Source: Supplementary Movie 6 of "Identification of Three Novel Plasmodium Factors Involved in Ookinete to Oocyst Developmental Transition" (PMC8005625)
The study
The authors disrupt three genes, PIMMS01, PIMMS57 and PIMMS22, in the rodent malaria parasite Plasmodium berghei, and test how each mutant develops in the mosquito. The ookinete is the crescent-shaped stage that crosses the mosquito midgut wall.

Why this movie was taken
It is one of three movies of Δc57 ookinetes (about 70% of the PIMMS57 coding sequence targeted for deletion), part of a motility assay that also covers the c507 parental line and the other two knockouts. Ookinetes from a 24 h in vitro culture were set in Matrigel on a slide and filmed by time-lapse. The frames are greyscale, single panel, with no colour marker, scale bar or clock. The timing is uncertain: the methods say one frame every 5 s for 10 min, the legend says 20 frames per second for 2 min; the file has 121 frames.

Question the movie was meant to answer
Do ookinetes lacking PIMMS57 move in Matrigel, and if so, how and how fast?

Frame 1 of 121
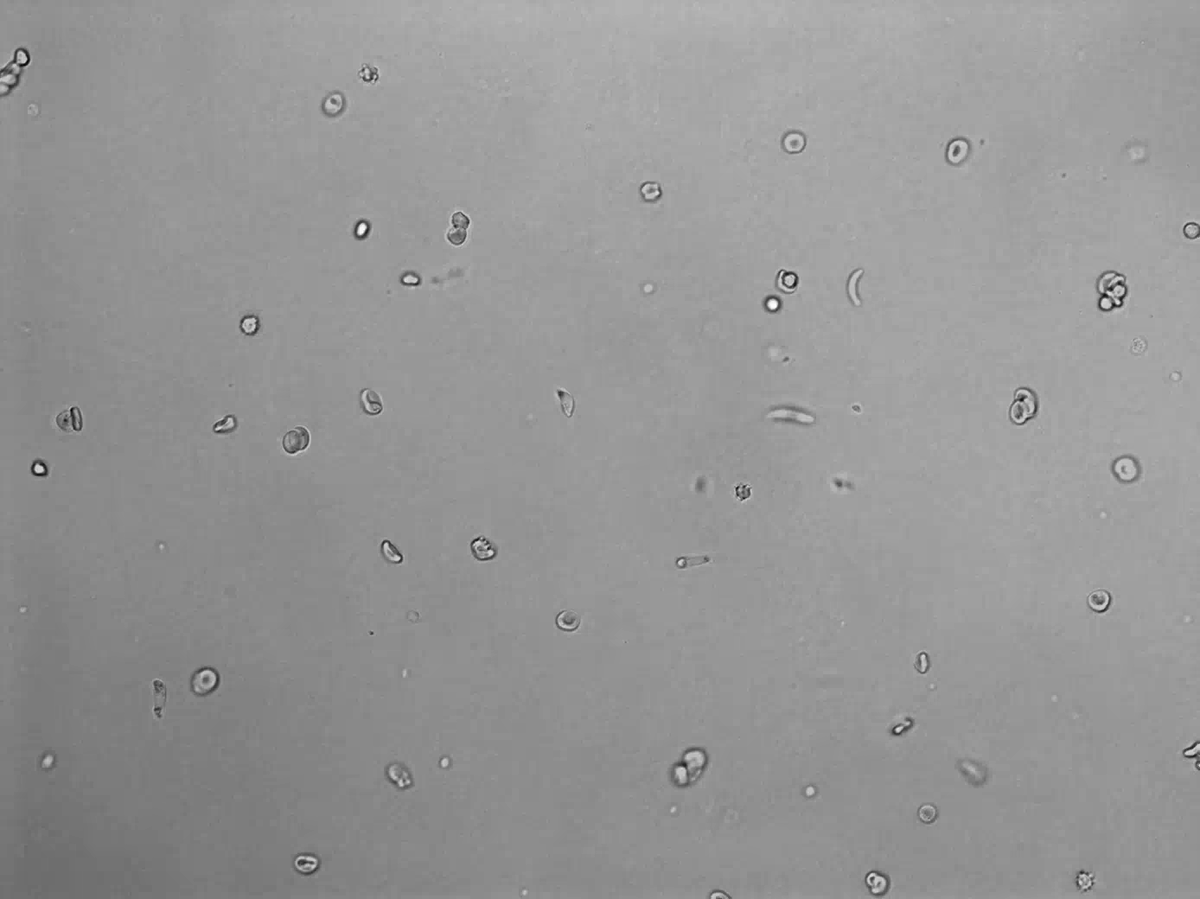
The subject is a Plasmodium berghei ookinete, the motile zygote-derived stage that must leave the blood meal and cross the mosquito midgut wall. From work on other ookinetes, it glides without cilia or changes in overall cell form: micronemes at the front secrete adhesins such as CTRP, and an actin–myosin motor, anchored in the inner membrane complex beneath the plasma membrane, drives them rearward and pushes the cell forward. Subpellicular microtubules hold the crescent shape, and in a three-dimensional gel the path is typically a corkscrew. Matrigel supplies the grip. The assay asks whether losing PIMMS57 damages this machinery or its control, or leaves gliding intact so that any defect in the mosquito must arise elsewhere.

At the start, at least two parasites have reached a mature-looking crescent, so this presumed Δc57 culture can complete the shape change from zygote to ookinete. One is strongly curved beside two rounded cells; the other lies flatter nearby. A few other slender or knobbed bodies may be incompletely formed or degenerating ookinetes. Most remaining cells are probably blood cells carried over from culture, some crenated, and useful as passive landmarks. A single frame cannot show whether either crescent is gliding.

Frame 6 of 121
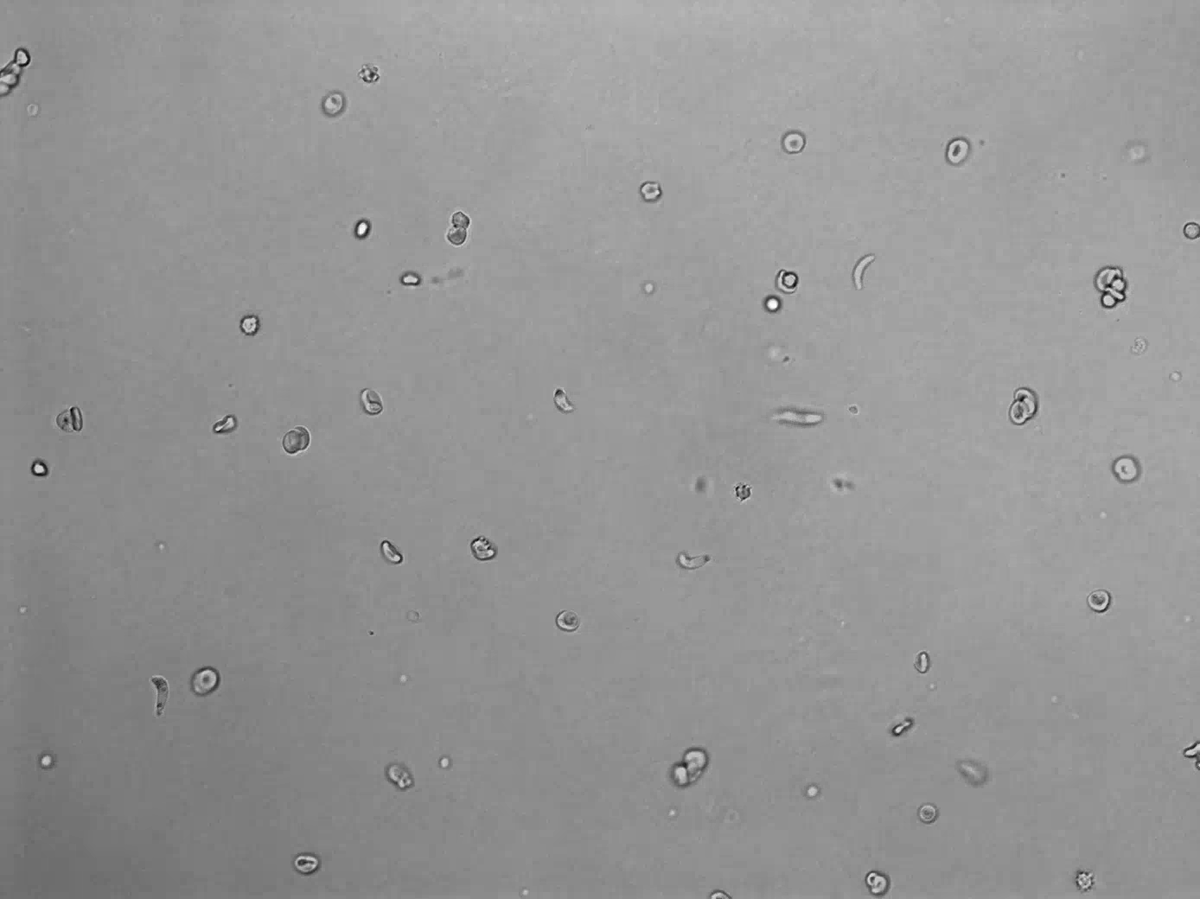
The presumed Δc57 ookinetes are moving, so the gliding motor can work in this culture. The crescent beside the two rounded cells advances by nearly half its length, one tip leading and the other following, while the landmark blood cells hold their places. That rules out stage drift or flow as the main cause. The flatter ookinete also creeps forward along its long axis, and its outline looks straighter, probably because a rigid curved cell is rolling as it travels. The curved parasite looks frozen at first while the cell cluster already shifts, so the picture is probably refreshed unevenly across the field here, and single early steps are not reliable speeds.

I suggested that the slender and knobbed bodies might be malformed or degenerating. At least three now appear as curved, crescent-like cells near their original sites, so they are more likely ookinetes turning in the gel with little net progress. The cell cluster is rearranging too, perhaps pulled by an attached parasite.

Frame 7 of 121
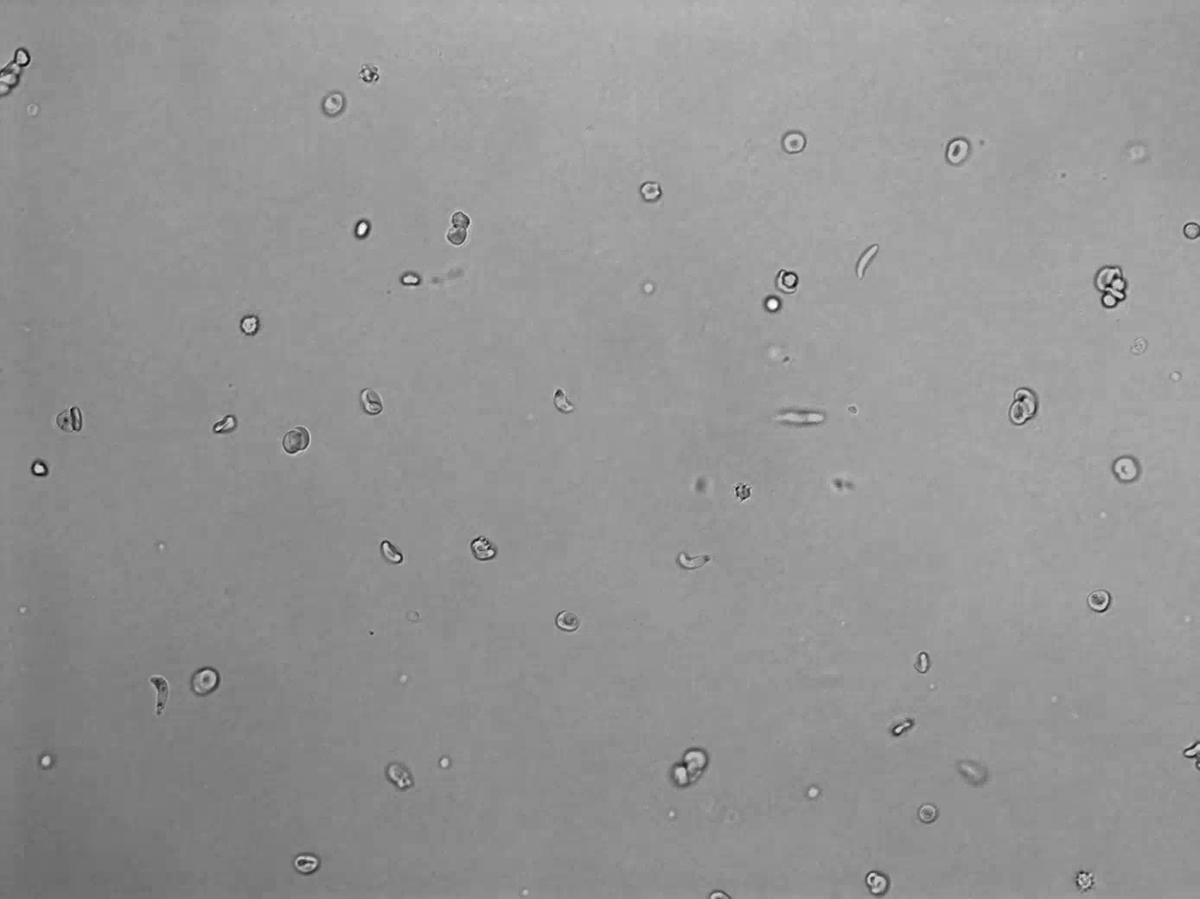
The curved ookinete keeps gliding and probably rotates about its long axis as it goes. In this single step it advances about a quarter of its length with the same tip leading, while its bow flattens to a nearly straight profile. A rigid crescent turned partly edge-on would look like this, which fits the corkscrew expected in a gel, although one step cannot give the rotation's handedness or exclude some bending. Forward travel with rolling suggests that the presumed Δc57 motor is pulling adhesins rearward along a slightly helical path.

The flatter ookinete also loses its wavy outline but barely advances, so it may be turning with poor traction or gliding partly out of the focal plane. The other crescents and the blood cells stay almost in place. Scaled roughly against the red cells, the curved parasite's step is near 3 µm, too far for typical ookinete gliding in 5 s. It probably includes travel from the opening frames, when this part of the picture stood still; averaged since the start, the cell moves nearer 13 µm/min at 5 s per frame.

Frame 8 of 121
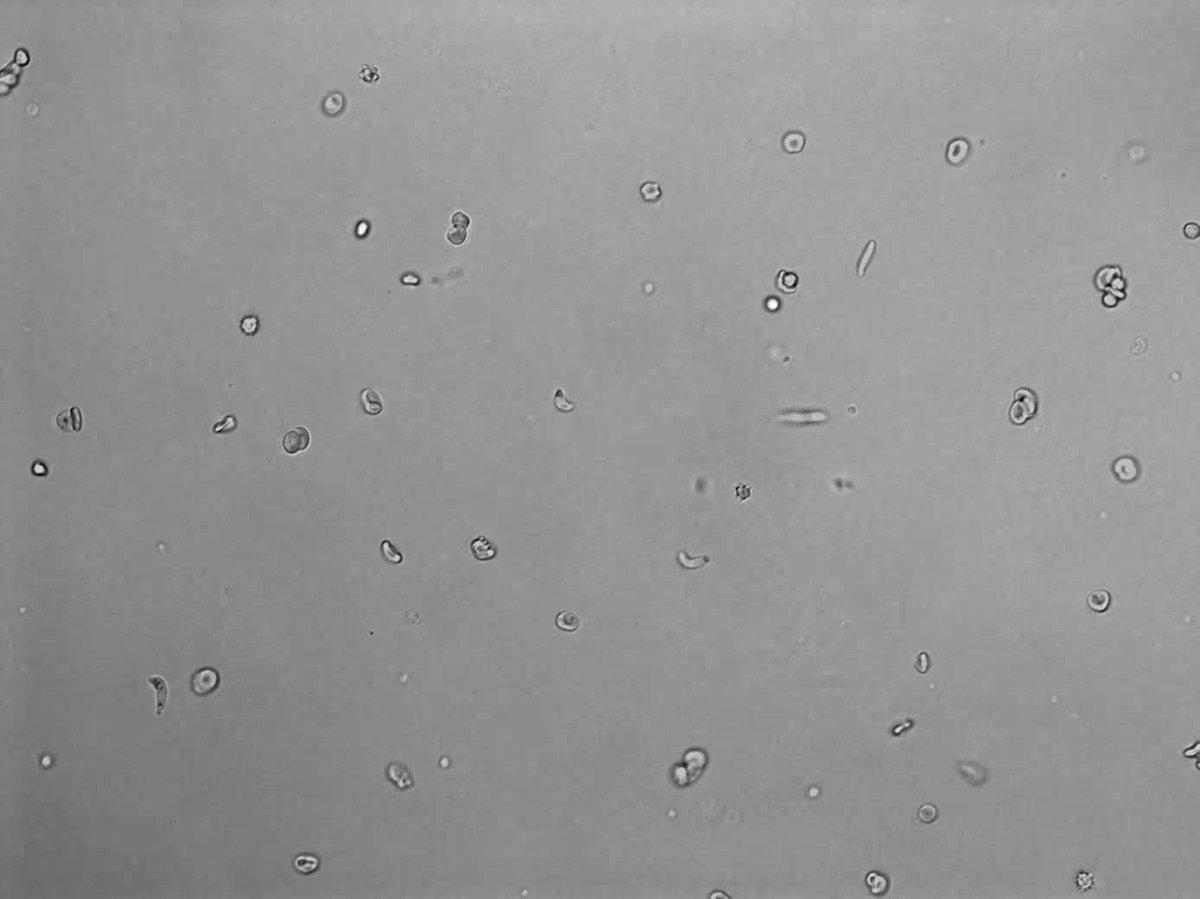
Both mobile ookinetes keep gliding along their long axes, so the presumed Δc57 motor is still producing forward thrust. The parasite beside the two rounded cells moves slightly further with the same tip leading, and its profile becomes straighter and narrower, which extends the earlier change and fits continued slow rolling of a rigid crescent. Its step is only about 0.5–1 µm when scaled against the red cells, much less than the last one. The difference says little about its motor, because the early picture seems to be refreshed unevenly. Averaged since the start it has covered about 7 µm, near 12 µm/min if frames are 5 s apart, fast but plausible for an ookinete.

The flatter ookinete advances by a similar small amount toward the nearby particle, which weakens my suggestion that it had poor traction. The crescent with a pointed, dark tip shows at most a slight pivot around that tip, without net travel. The blood cells stay put, so flow is not carrying the gliders.

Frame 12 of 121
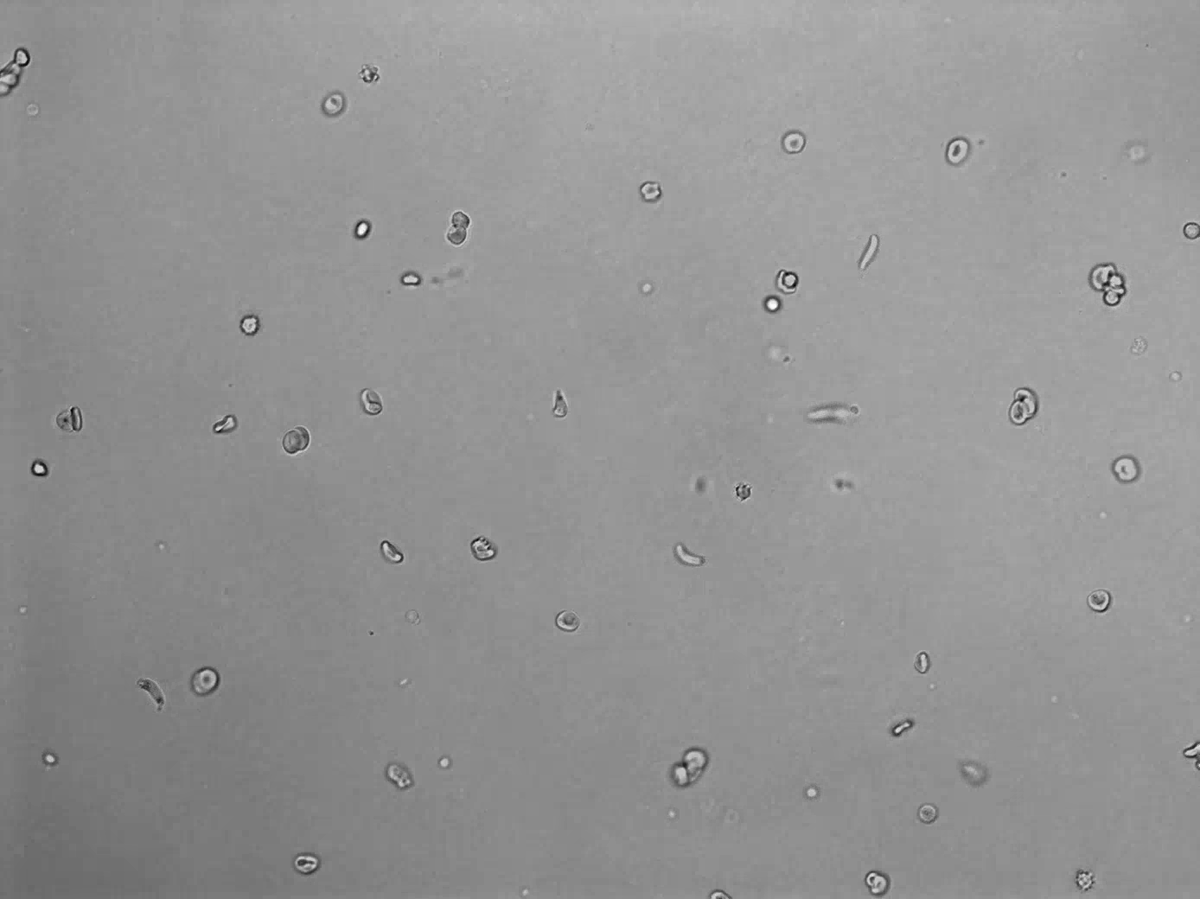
The flatter presumed Δc57 ookinete keeps driving forward and covers about half its length, until its leading tip meets the nearby particle, which barely moves. The longest step comes first, about 3 µm, followed by shorter ones. That jump is too large for 5 s and probably delivers travel that the unevenly refreshed early picture had withheld, so it is not a burst of thrust. Averaged from the start, this cell and the glider near the two rounded cells come out alike, each about 9–10 µm in 55 s, or near 10 µm/min. The second glider now gains only about 1.5 µm in its original direction and keeps a straight, spindle-like profile, so it is slowing.

The crescents without clear travel are not passive either: three swing to new orientations near their starting sites while most neighbouring blood cells hold still, and the one with a dark tip shortens to a rounded teardrop about that fixed end. Their motors are probably active, with adhesion too localised or poorly released for forward progress. The cell cluster also keeps turning, though no parasite pulling it is resolved.

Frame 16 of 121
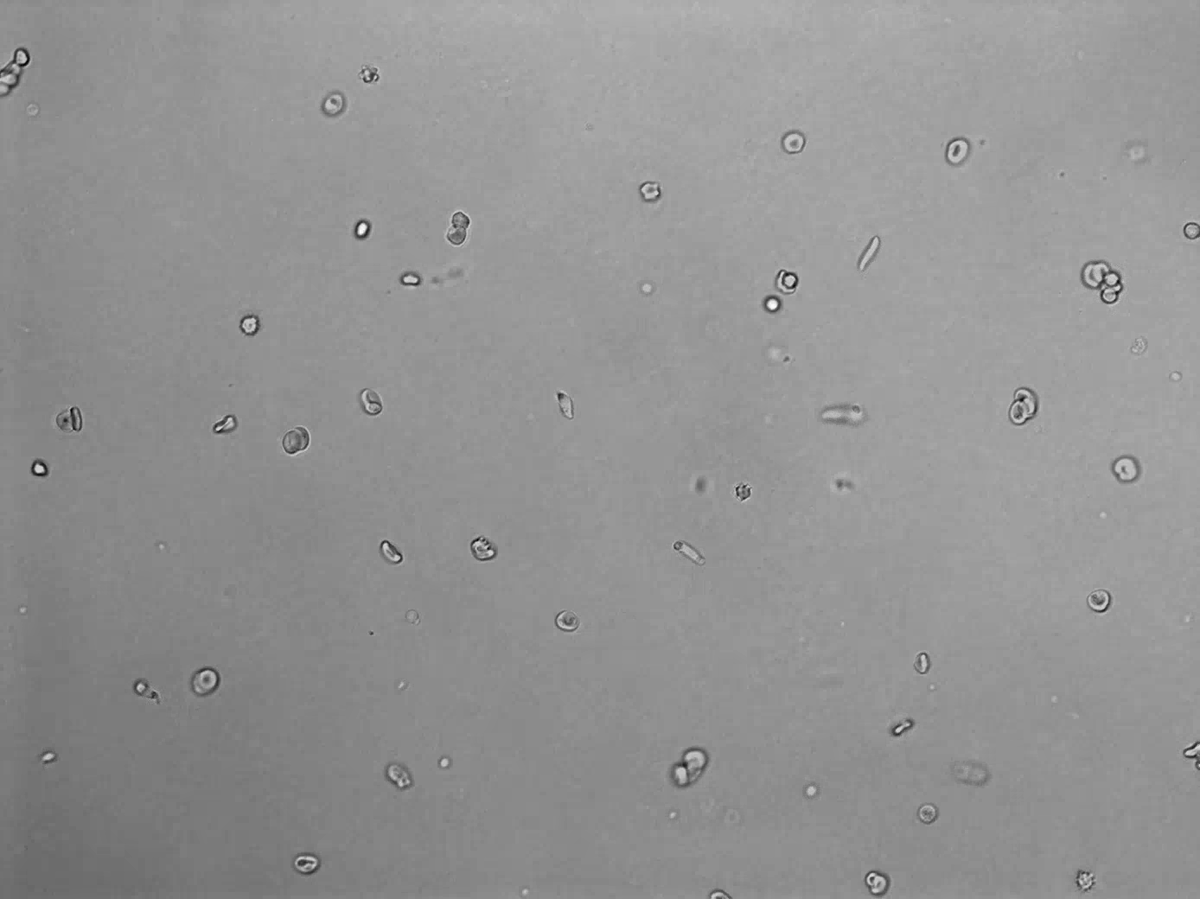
The two presumed Δc57 gliders now differ: one keeps its thrust while the other pauses. The flatter ookinete advances by small, fairly even steps, about 3 µm in total scaled against the red cells, or roughly 9 µm/min if frames are 5 s apart, plausible for an ookinete. Its leading tip slides past the particle without displacing it. I called that a meeting, but the parasite more likely passes above or below it, as its blurred outline suggests. The glider near the two rounded cells barely travels and its straight spindle profile hardly changes, so rolling has stopped along with travel. Either its motor has paused or its grip has locked; the movie cannot tell which.

The slower crescents still reorient. One shrinks from a curved rod to a ring with a dark point beside it, probably tipping toward the optical axis, while another straightens. The dark-tipped teardrop lengthens again about its fixed end. The cell cluster shifts and turns among still neighbours, so a local pull remains likely, though its source is unresolved.

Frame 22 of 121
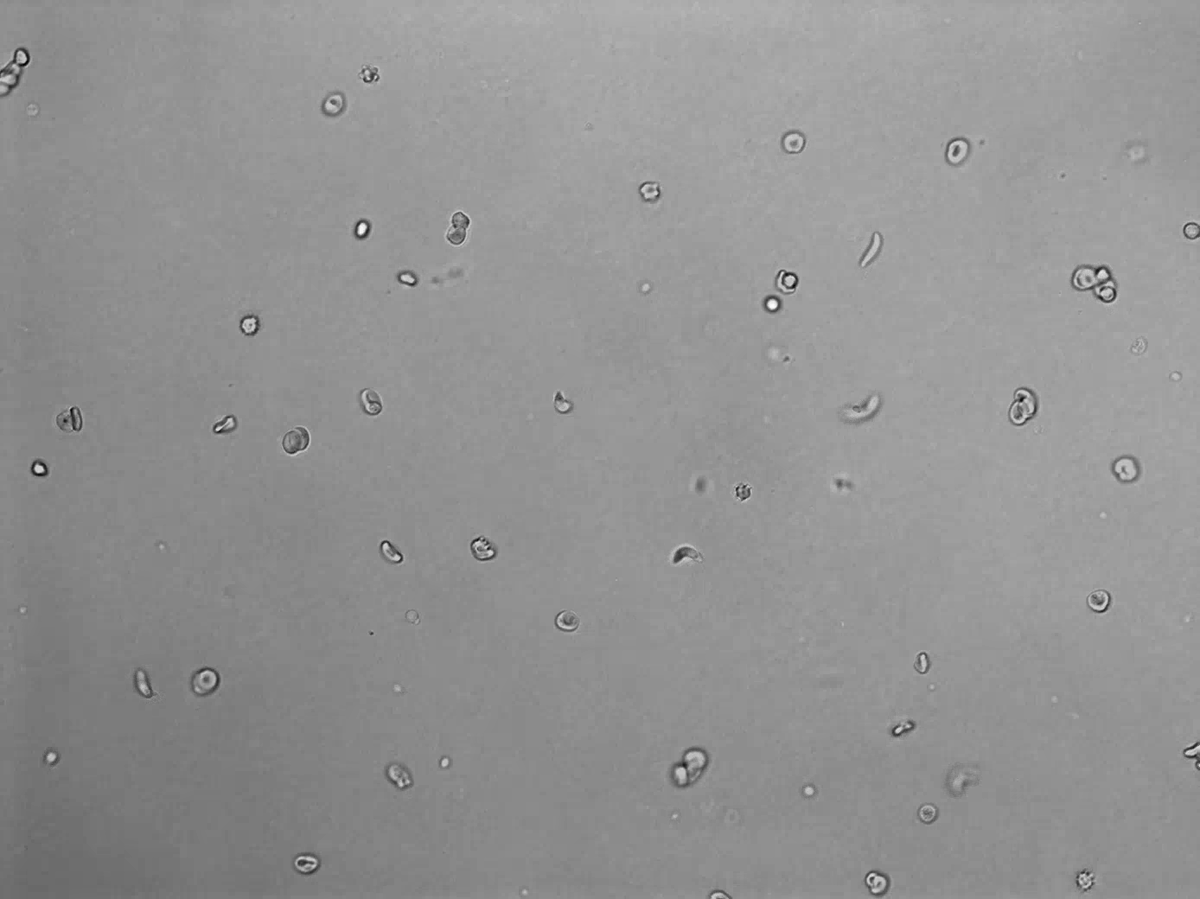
The flatter presumed Δc57 ookinete keeps its thrust and starts to turn. It gains about 4–5 µm scaled against the red cells, near 9 µm/min if frames are 5 s apart, matching its earlier pace. Its bow returns with the leading half angled off the old line and more sharply defined than the tail, so it is probably rolling and changing depth, as a corkscrew path requires. The particle stays put as the body slides by, supporting passage at another depth.

The glider near the two rounded cells ends its pause by rolling: its crescent profile returns, but bowed to the side opposite to its starting curve, then partly flattens, for only about 1 µm of advance. Straightening and then bowing the other way is what half a turn of a rigid crescent would show, the first such reversal here.

The ring with a dark point lengthens back into a curved rod, confirming that it had been an ookinete tipped on end. Another now foreshortens into a teardrop, and a third swings from rod to arch, all without leaving their sites. A blurred body below also becomes crescent-like and shifts slightly, probably another ookinete out of focus. Motor activity therefore seems commoner here than productive gliding.

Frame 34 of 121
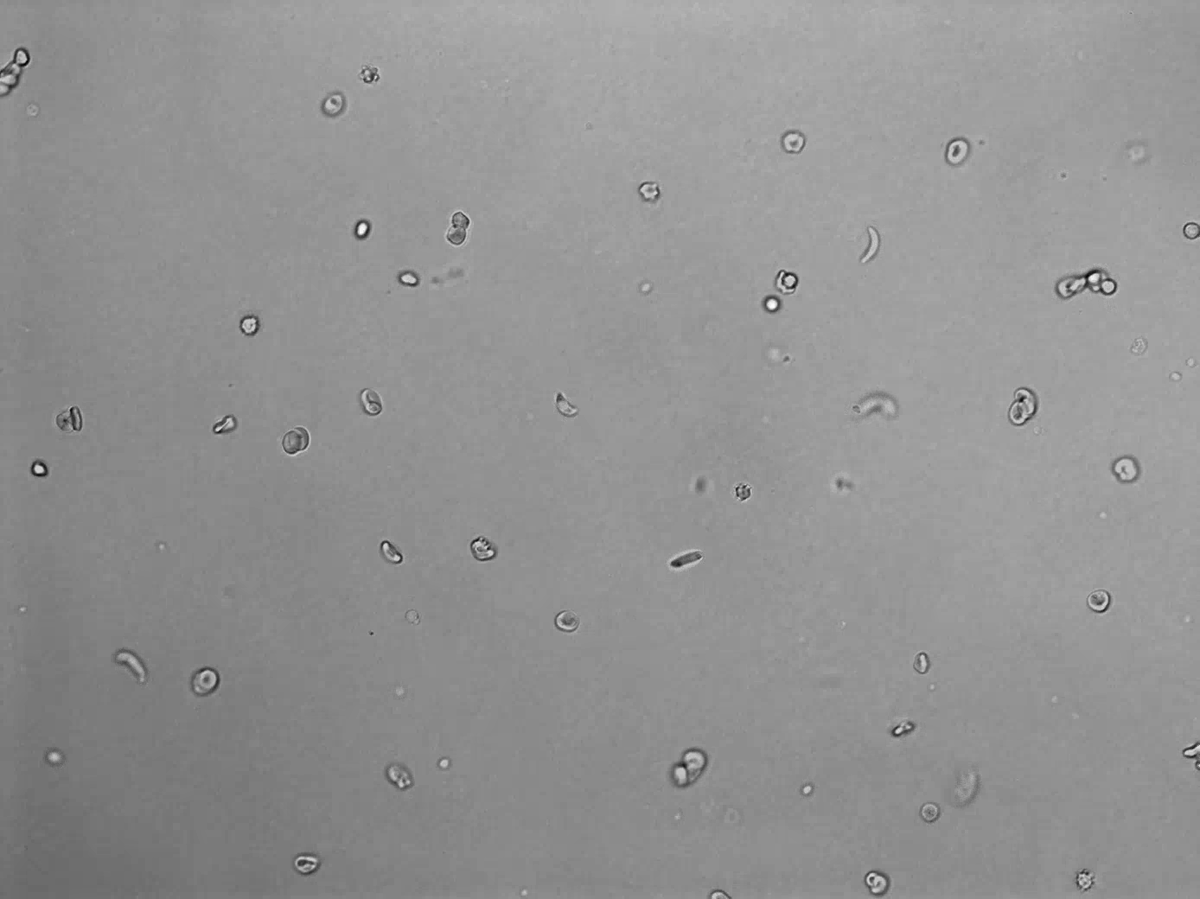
The flatter presumed Δc57 ookinete now rolls more than it advances. Its bow straightens and then returns curved to the opposite side, as if a rigid crescent had made about half a turn about its long axis. This is the clearest support yet for corkscrew gliding, though handedness is still unreadable. It gains only about 4 µm, or 4 µm/min if frames are 5 s apart, slower than before. Its blur grows, so travel in depth may hide part of its path. The fixed particle now lies at its tail. The glider near the two rounded cells also rolls to a full crescent with little progress.

The crescent beside an oval blood cell leaves its site: both ends shift, mostly late, by roughly 5 µm, while the neighbour stays put. So my split between gliders and stationary turners was too sharp; a parasite can switch to travel, probably as it gains better grip. Others still turn in place: the teardrop briefly shrinks, then re-extends, and the arch becomes a rod. The cluster opens into a chain, its puller still unresolved.

